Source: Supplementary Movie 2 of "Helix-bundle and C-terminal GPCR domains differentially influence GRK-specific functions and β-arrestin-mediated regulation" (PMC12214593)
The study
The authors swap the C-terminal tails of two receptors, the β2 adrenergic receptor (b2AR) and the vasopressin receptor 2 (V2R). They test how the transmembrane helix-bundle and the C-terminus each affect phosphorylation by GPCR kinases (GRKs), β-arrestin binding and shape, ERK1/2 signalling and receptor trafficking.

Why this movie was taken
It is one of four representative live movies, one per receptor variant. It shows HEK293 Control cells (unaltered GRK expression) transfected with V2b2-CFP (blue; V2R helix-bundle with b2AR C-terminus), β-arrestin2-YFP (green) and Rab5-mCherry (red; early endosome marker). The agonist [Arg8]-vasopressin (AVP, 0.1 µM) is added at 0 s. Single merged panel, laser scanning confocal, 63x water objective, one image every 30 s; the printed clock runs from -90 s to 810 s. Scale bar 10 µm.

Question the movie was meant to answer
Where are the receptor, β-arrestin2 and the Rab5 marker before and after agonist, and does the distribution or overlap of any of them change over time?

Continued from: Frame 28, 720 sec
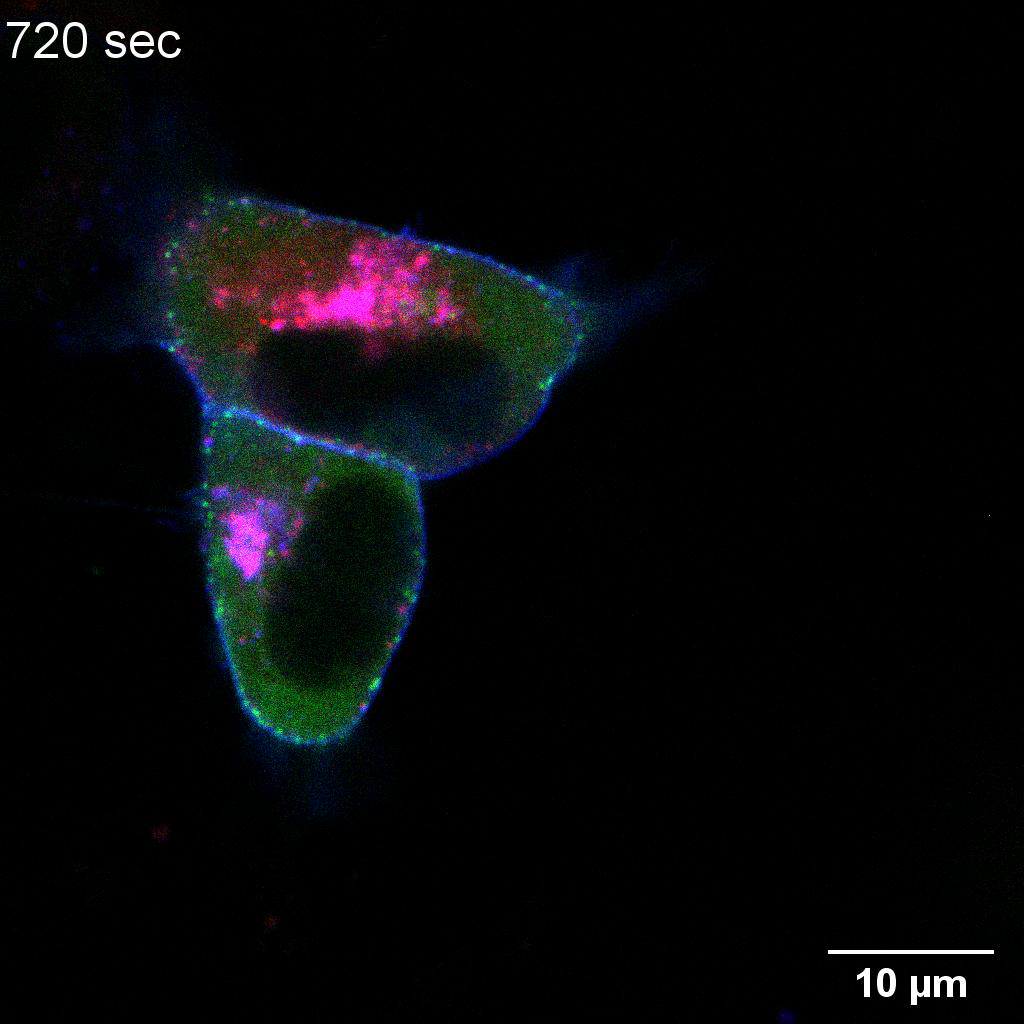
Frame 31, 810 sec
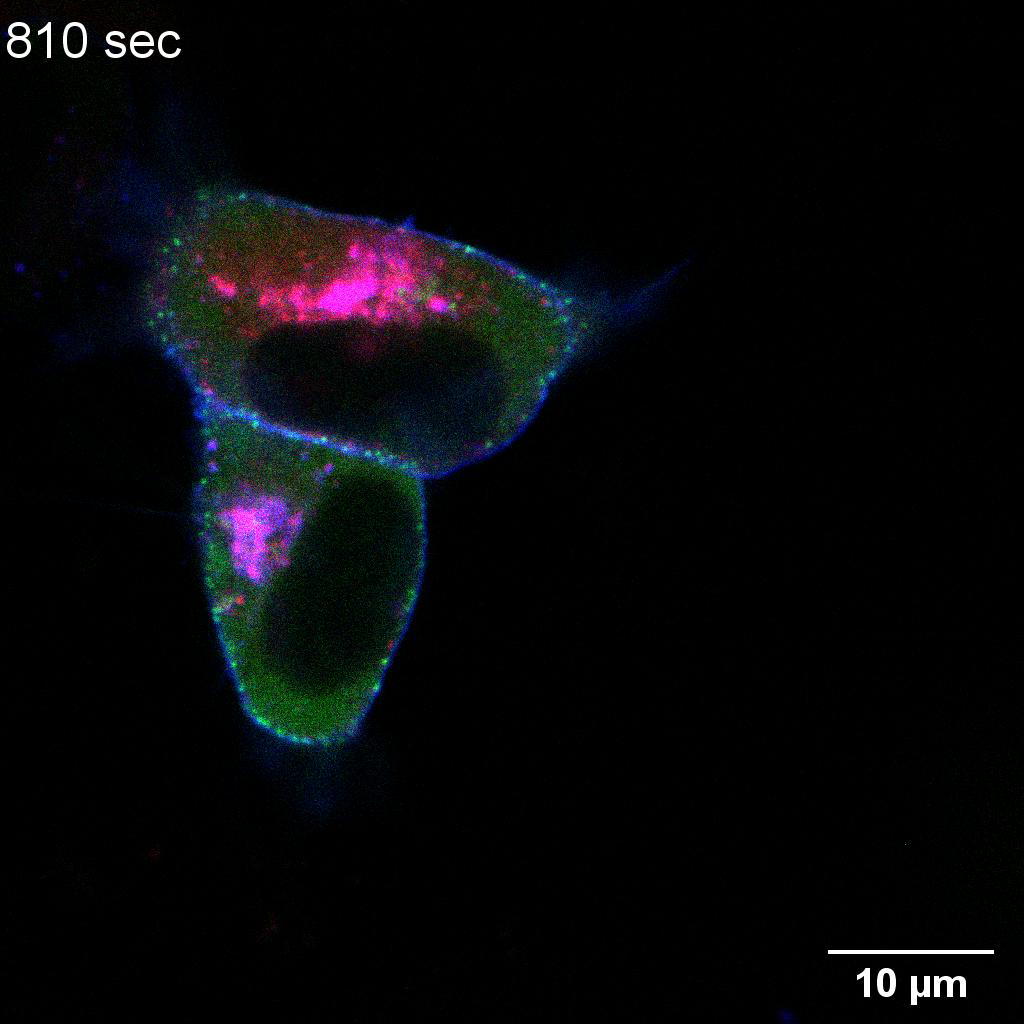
Β-Arrestin2 is still engaging receptor at the plasma membrane at 13.5 min. Its puncta line the free edges, are plentiful at the upper cell's tip and bead the cell-cell contact more clearly, while V2b2-CFP still outlines both cells. Recruitment is therefore sustained, probably by continuing turnover of receptor-arrestin complexes.

Endosomal transfer of arrestin remains limited at most. In the lower cell, receptor- and Rab5-bearing spots persist between the nucleus and the contact, changing position but carrying little obvious arrestin. This fits receptor entering early endosomes after arrestin release, though constitutive traffic is not excluded. At 810 s a small group below the lower cell's perinuclear cluster again mixes Rab5 with paler, arrestin-containing signal. Similar groups came and went there between about 150 and 630 s without growing, so this is a recurring minor overlap, either arrestin on a few endosomes or chance overlap with cytosol. The faint arrestin signal among the upper cell's clustered vesicles was already there before AVP, so it is not evidence of agonist-driven transfer.

Overall, the V2R core supports lasting arrestin recruitment here, but with the b2AR tail, arrestin does not visibly accumulate on Rab5 endosomes.

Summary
At rest (-90 s), V2b2-CFP lines the plasma membrane and filopodia, β-arrestin2 is mostly cytosolic and excluded from nuclei, and Rab5-mCherry marks scattered puncta and a perinuclear cluster that already contains receptor. A few arrestin spots also predate AVP. AVP activates the V2R helix-bundle. From other work, GRKs then phosphorylate the tail and arrestin binds receptor and clathrin adaptors. Arrestin recruitment is faint at about 60 s, distinct by 90 s and widespread by 120 s, and forms discrete puncta, probably clathrin-coated structures. These persist to 810 s, including along the cell–cell contact, so recruitment is sustained. Much arrestin stays cytosolic: in the lower cell's free end its signal falls by about a quarter between 30 and 150 s, partly through bleaching.

From about 210 s, small internal receptor spots become clearer in the lower cell. Many carry some Rab5 by 360 s, and a few lie just beneath the membrane at 540–600 s. Most lack obvious arrestin. Receptor may therefore enter early endosomes after shedding arrestin, as the b2AR tail would predict, but the spots do not steadily accumulate and constitutive traffic could supply them.

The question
Partly answered. The movie shows clearly that β-arrestin2 moves from cytosol to plasma-membrane puncta (compare -90 or 30 s with 120 s) and stays there (360, 600 and 810 s). Receptor remains largely at the surface and in the perinuclear clusters throughout. Rab5 stays mainly perinuclear, with mobile peripheral spots, and shows no clear lasting gain in arrestin overlap. A small mixed group below the lower cell's cluster comes and goes from about 150 to 630 s and returns at 810 s without growing.

The companion movies show what accumulation looks like. With native V2R, one well-resolved cell loses over 90% of its cytosolic arrestin signal by 150 s, and arrestin then builds up on perinuclear receptor vesicles, clearly by 480 s. With native b2AR, receptor vesicles gather inside one cell by 240 s with little arrestin. V2b2 shows neither pattern strongly.

Agonist-driven receptor uptake is suggested (360, 540–600 s) but unproven, because receptor overlapped Rab5 before AVP. Two cells, one focal plane, dimming signals and unequal expression between movies prevent firm quantification.

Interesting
First, arrestin clusters where receptor looks continuous. In other work, some receptors activate arrestin and release it, leaving it in clathrin structures without them. This movie is weak evidence for that, because receptor is also barely enriched at arrestin puncta in the native V2R movie, where the tail is known to hold arrestin. Abundant surface receptor probably hides its clusters. TIRF of receptor, arrestin and labelled clathrin, with FRAP, would test it.

Second, a receptor–Rab5 cluster exists before agonist, with arrestin spots beside it in the upper cell. It could be constitutively internalised receptor or Golgi receptor beside endosomes. The overlap is clear, its cause unknown. Surface-labelling receptor before AVP, a Golgi marker and cycloheximide would separate these.

Third, the cells change shape in two ways. At AVP addition all three labels dim together by about one sixth, and the companion movies also dim then, so a focus or addition artefact is likely. But the upper cell's apex also draws back gradually, about 3 µm by 330 s, while its opposite shoulder advances about 3 µm by 810 s, which one focus jump cannot explain. Receptor-driven actin remodelling, ordinary motility or slow focus drift remain possible. Vehicle addition, z-stacks, an actin reporter and a V2R antagonist would test it.

